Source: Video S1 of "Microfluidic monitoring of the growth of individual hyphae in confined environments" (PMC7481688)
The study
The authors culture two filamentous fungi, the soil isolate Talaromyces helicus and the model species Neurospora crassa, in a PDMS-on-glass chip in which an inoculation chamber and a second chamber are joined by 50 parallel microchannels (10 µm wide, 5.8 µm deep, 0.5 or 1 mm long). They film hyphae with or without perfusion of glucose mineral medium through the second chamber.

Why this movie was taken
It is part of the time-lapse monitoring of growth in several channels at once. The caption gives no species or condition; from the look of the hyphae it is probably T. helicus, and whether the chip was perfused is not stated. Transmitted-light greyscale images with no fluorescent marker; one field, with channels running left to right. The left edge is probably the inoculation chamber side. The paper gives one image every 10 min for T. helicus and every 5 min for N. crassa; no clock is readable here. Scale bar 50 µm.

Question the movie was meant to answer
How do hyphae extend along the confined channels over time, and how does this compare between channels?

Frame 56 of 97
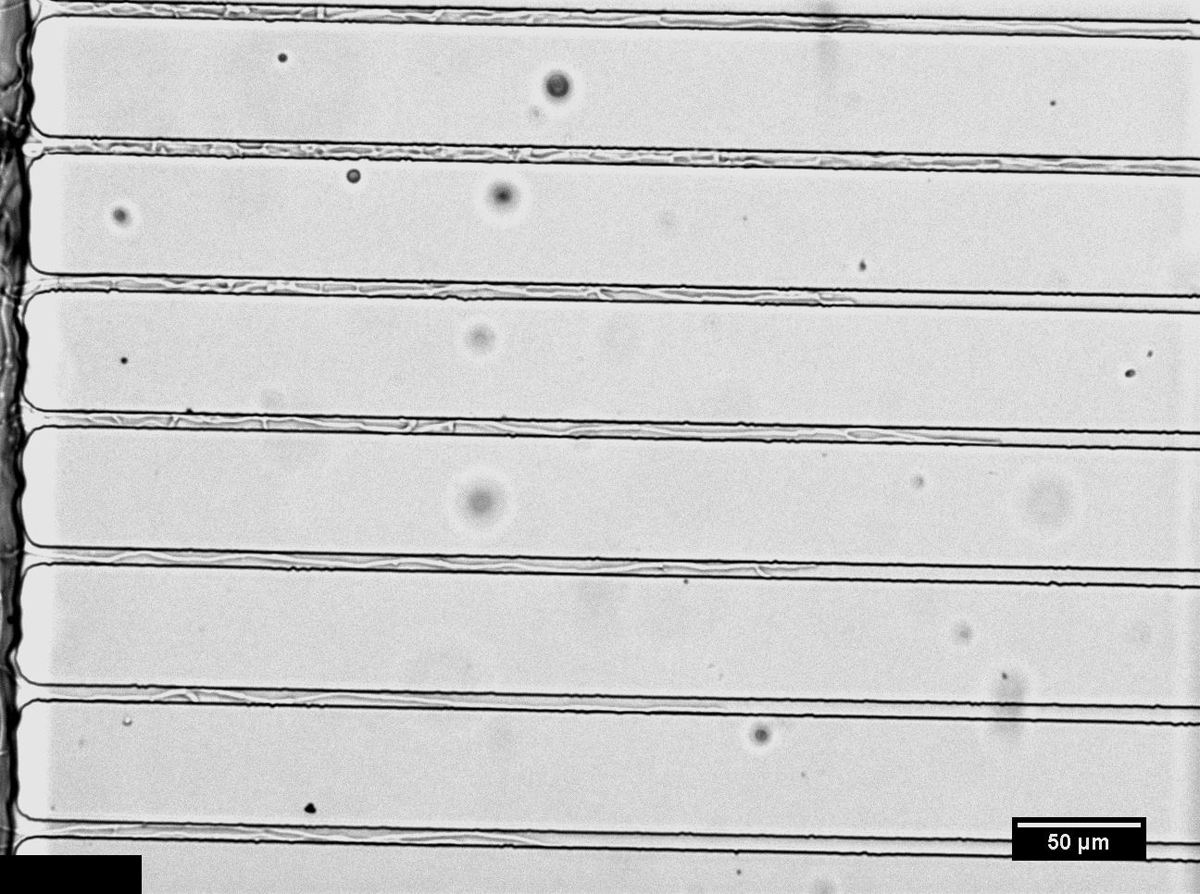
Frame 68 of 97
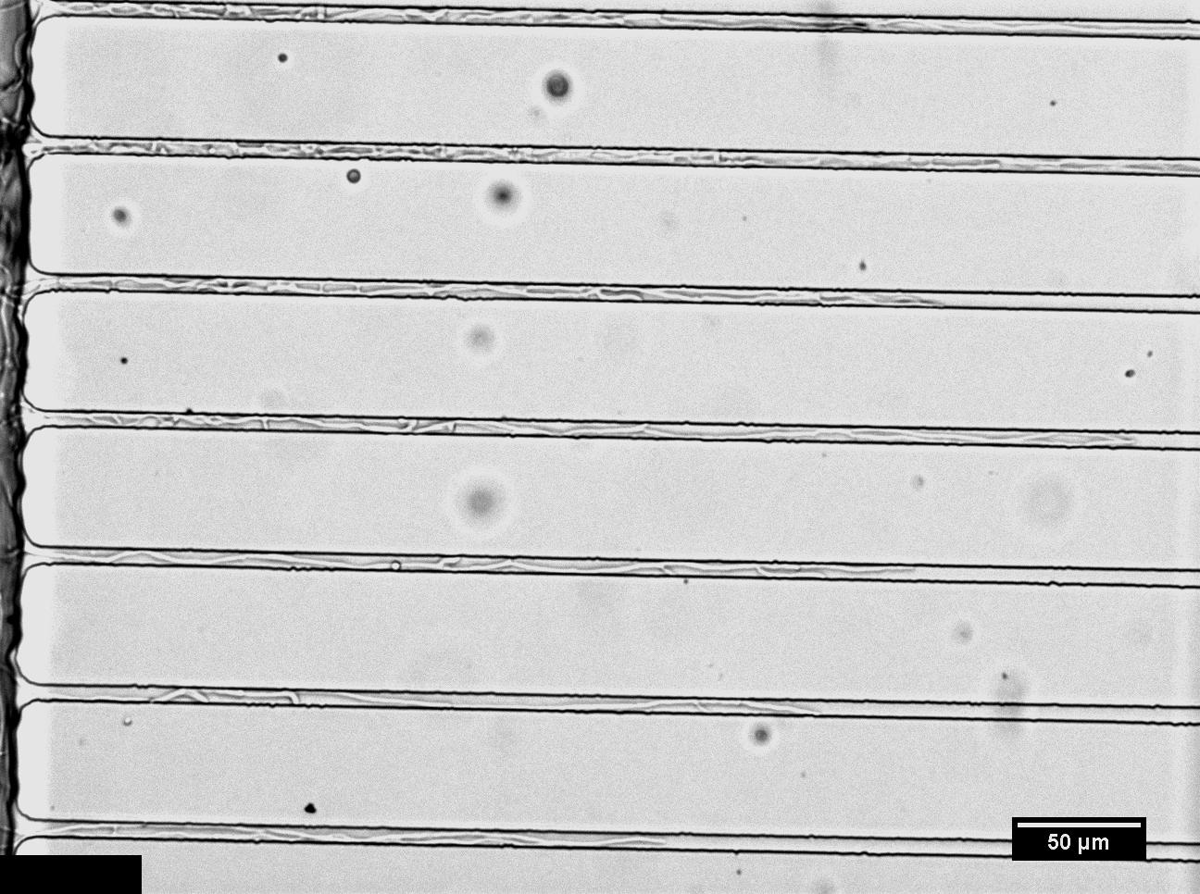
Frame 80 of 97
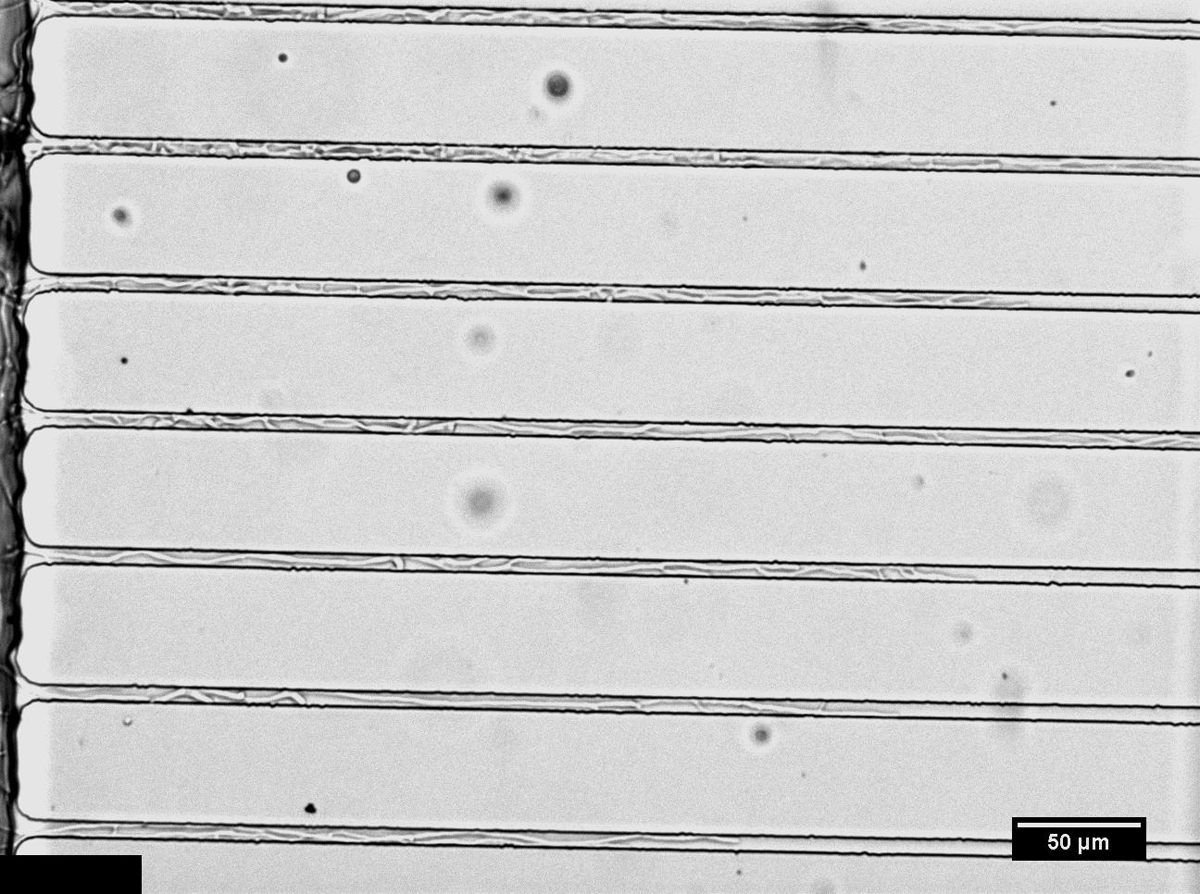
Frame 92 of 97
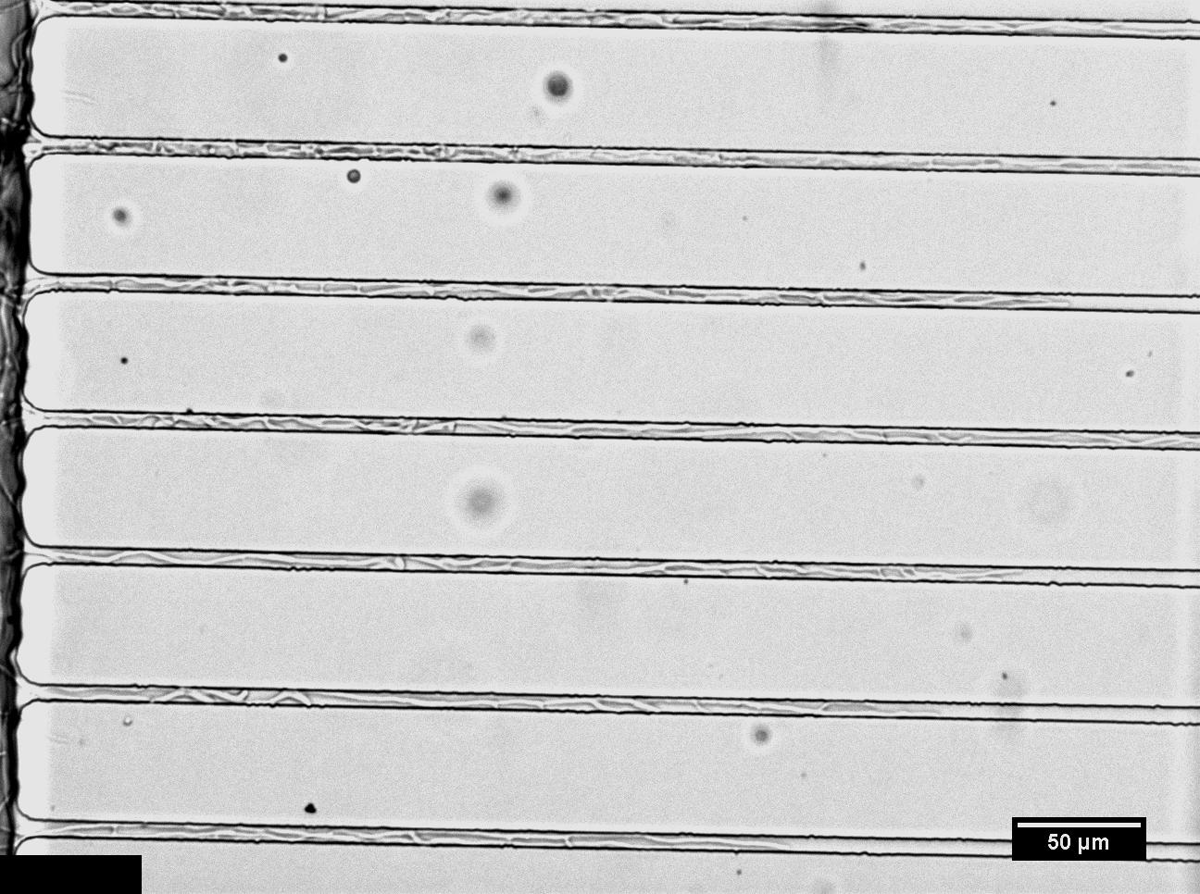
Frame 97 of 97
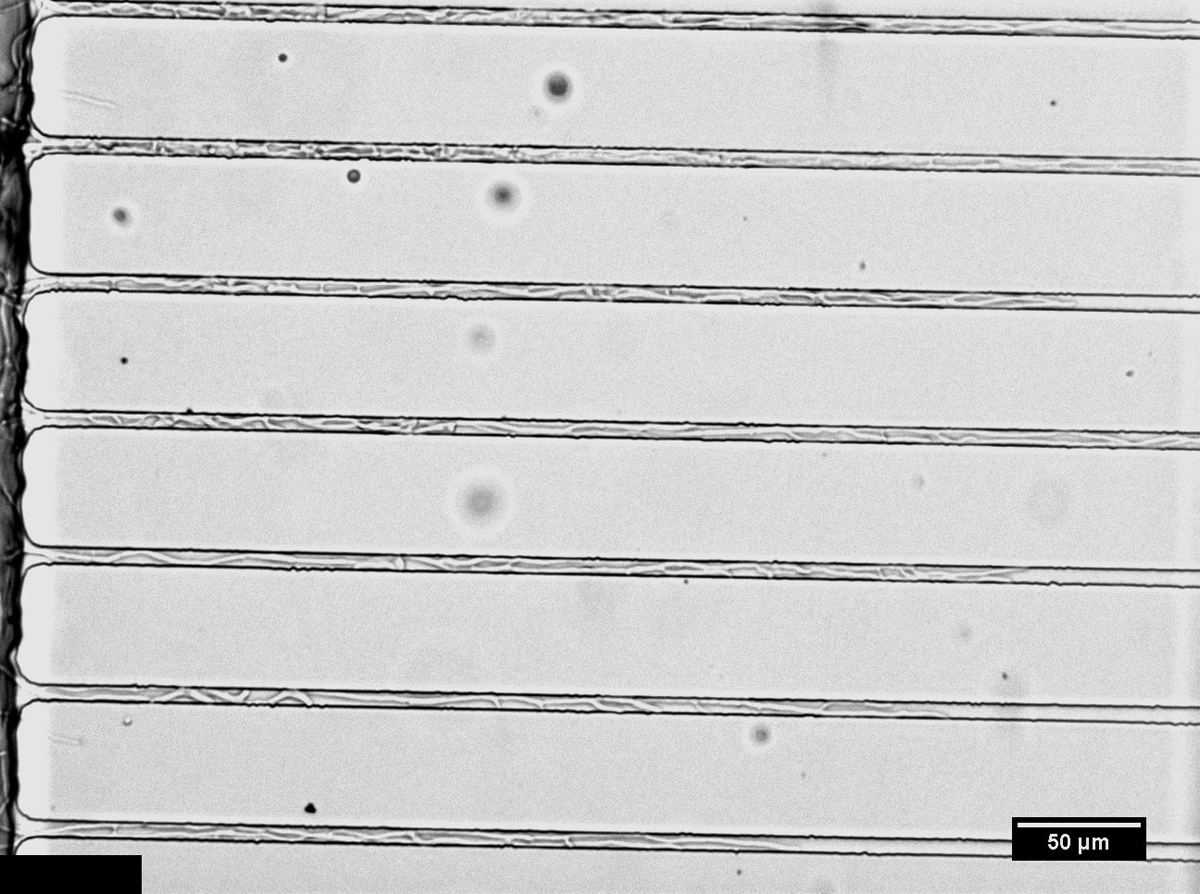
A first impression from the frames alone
Leading tips at different depths slow together and nearly stall while younger hyphae keep growing. Seen in frames: four leaders at different depths fall from about 4-6 µm per interval early on to about 1.5-1.8 µm (frames 80-92), then to under 1 µm (frames 92-97). Between about frames 76 and 89 a second hypha in the sixth channel still extends at about 3 µm per interval. For most of the movie distance from the entrance did not set the pace, so a simple supply-length limit fits poorly. Inference: local nutrient depletion, waste or oxygen limitation, competition from branches, or a regulated shift from exploring to filling space. The near-simultaneous decline across separate channels is the unexplained part.

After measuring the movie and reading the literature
Fungal tips in neighbouring channels slow down together
Late in one movie, all four leading fungal threads still in view lose most of their speed within a few frames of each other although they are at different depths, and most of the other growing tips slow too, including a young one near the entrance.

What cannot be tested comes first: there is no matched movie with and without perfusion, no change of medium and no temperature log, so the cause of the slowing is untested. None of the three other movies (0 of 3) shows a field-wide decline, but they are not matched controls.

What is seen is that leading hyphae at different depths slow at about the same time. In difference kymographs of the straightened channels, all four leaders still in view (4 of 4) run at about 3.4-4.9 µm per frame early on and fall to 0.6-0.9 at frames 92-96. They pass half their early speed at frames 79-85, at positions spread over 110 µm. Breakpoint fits on a noisier track scatter more, over frames 63-80, so the timing is approximate. The leaders of the other three channels had left the view; that of channel 4 had not yet slowed. Earlier leaders crossed 300-360 µm at 2.8-3.3 µm per frame, whereas channel 7, arriving last, ran at 1.5. Depth alone therefore does not set the pace. Raw strips show the same tips, and drift, focus and brightness are too stable to create the effect.

The contrast with younger hyphae fails after frame 88. The near-entrance hypha keeps 2.8 µm per frame until then and drops to 0.8, though it is crossing older hyphae. Of 16 carefully tracked tips, 10 fall to about half speed or less, two slow mildly, and four, all subapical branches, hold or gain speed. Five more branches followed only with a rougher tracker all seem to slow at the end. A special exemption for branches is therefore weak.

The best-supported reading is a shared limitation that builds up as biomass fills an unperfused chip. Competition from branches, inhibition between hyphae and a late disturbance of the chip remain possible. Hyphae do creep under the PDMS from about frame 85, but the leaders began slowing earlier.

The source paper reports the core: T. helicus in static chips is often decelerating, and under flow it is not (Fig. 5b). For 2D growth it adds that some hyphae stop while others continue as density rises. A later study, of which I read passages, finds penetration rates falling along channels in most species tested. What is left is the approximate shared timing, independent of depth, in four leaders of one field: a modest detail on a reported behaviour.

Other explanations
1. Branch competition or reallocation within each hypha; about 15%. For: 4 of 6 refined branches hold speed while leaders fade; the paper links branching to pauses or slower elongation. Against: 5 of 5 roughly tracked branches appear to slow, and so do second hyphae and the near-entrance hypha.
2. Density-dependent inhibition ('quorum sensing'), proposed by the authors for 2D growth; about 8%. Not separable here from depletion.
3. Temperature, light cycle or late chip disturbance (drying, PDMS peeling); about 12%. For: 12 of 16 refined tips slow; hyphae appear under PDMS pillars from about frame 85 and brightness shifts slightly; drying occurred in static chips. Against: leaders slow from about frame 70-78, before these signs, and four branches do not slow. No log is available to exclude it.
4. Supply length or depth alone; under 5%. Depth-matched speeds disagree, though depth and time are confounded within any single channel.
5. Focus or tracking artefact for the leaders; under 3%. Tips are visible in raw strips.

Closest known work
PMC7481688 (source; opened) is nearest: same chip, probably same species; reports deceleration in static channels and, in 2D, some hyphae stopping while others grow. Left as new: the approximate shared timing in 4 of 4 leaders and its independence of depth in one field.
PMC11684722 (passages opened): 10 and 5 µm channels, seven soil fungi; penetration rates of most species fall along the channels and some stop. Same phenomenon, read as confinement; in the passages read, time is not separated from depth.
PMC10213032 (not opened; start of abstract): growth phases of the Podospora anserina network; not confined channels as far as shown.
PMC7138781 and PMC5519613 (not opened; abstracts): apical compartments sustain their own growth after dissection; bears on the rival that branches drain leaders.

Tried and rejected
The first tracker jumped between parallel tips in ch3, ch5 and ch7; its late leader numbers were discarded (e.g. ch3 2.89 at frames 86-92). Its five extra branches, which all drop at the end, were not re-tracked and are reported as counter-evidence. The front-threshold tracker was noisy and ran negative late; its breakpoints (63-80) are reported as a limit on synchrony. One script stopped with an index error and was rerun. The first under-pillar front was noise; the later one is usable to about frame 93. The 16 refined tips were chosen because they were traceable in a check, not at random. No frame interval or perfusion label is available, so no hourly speed is given.

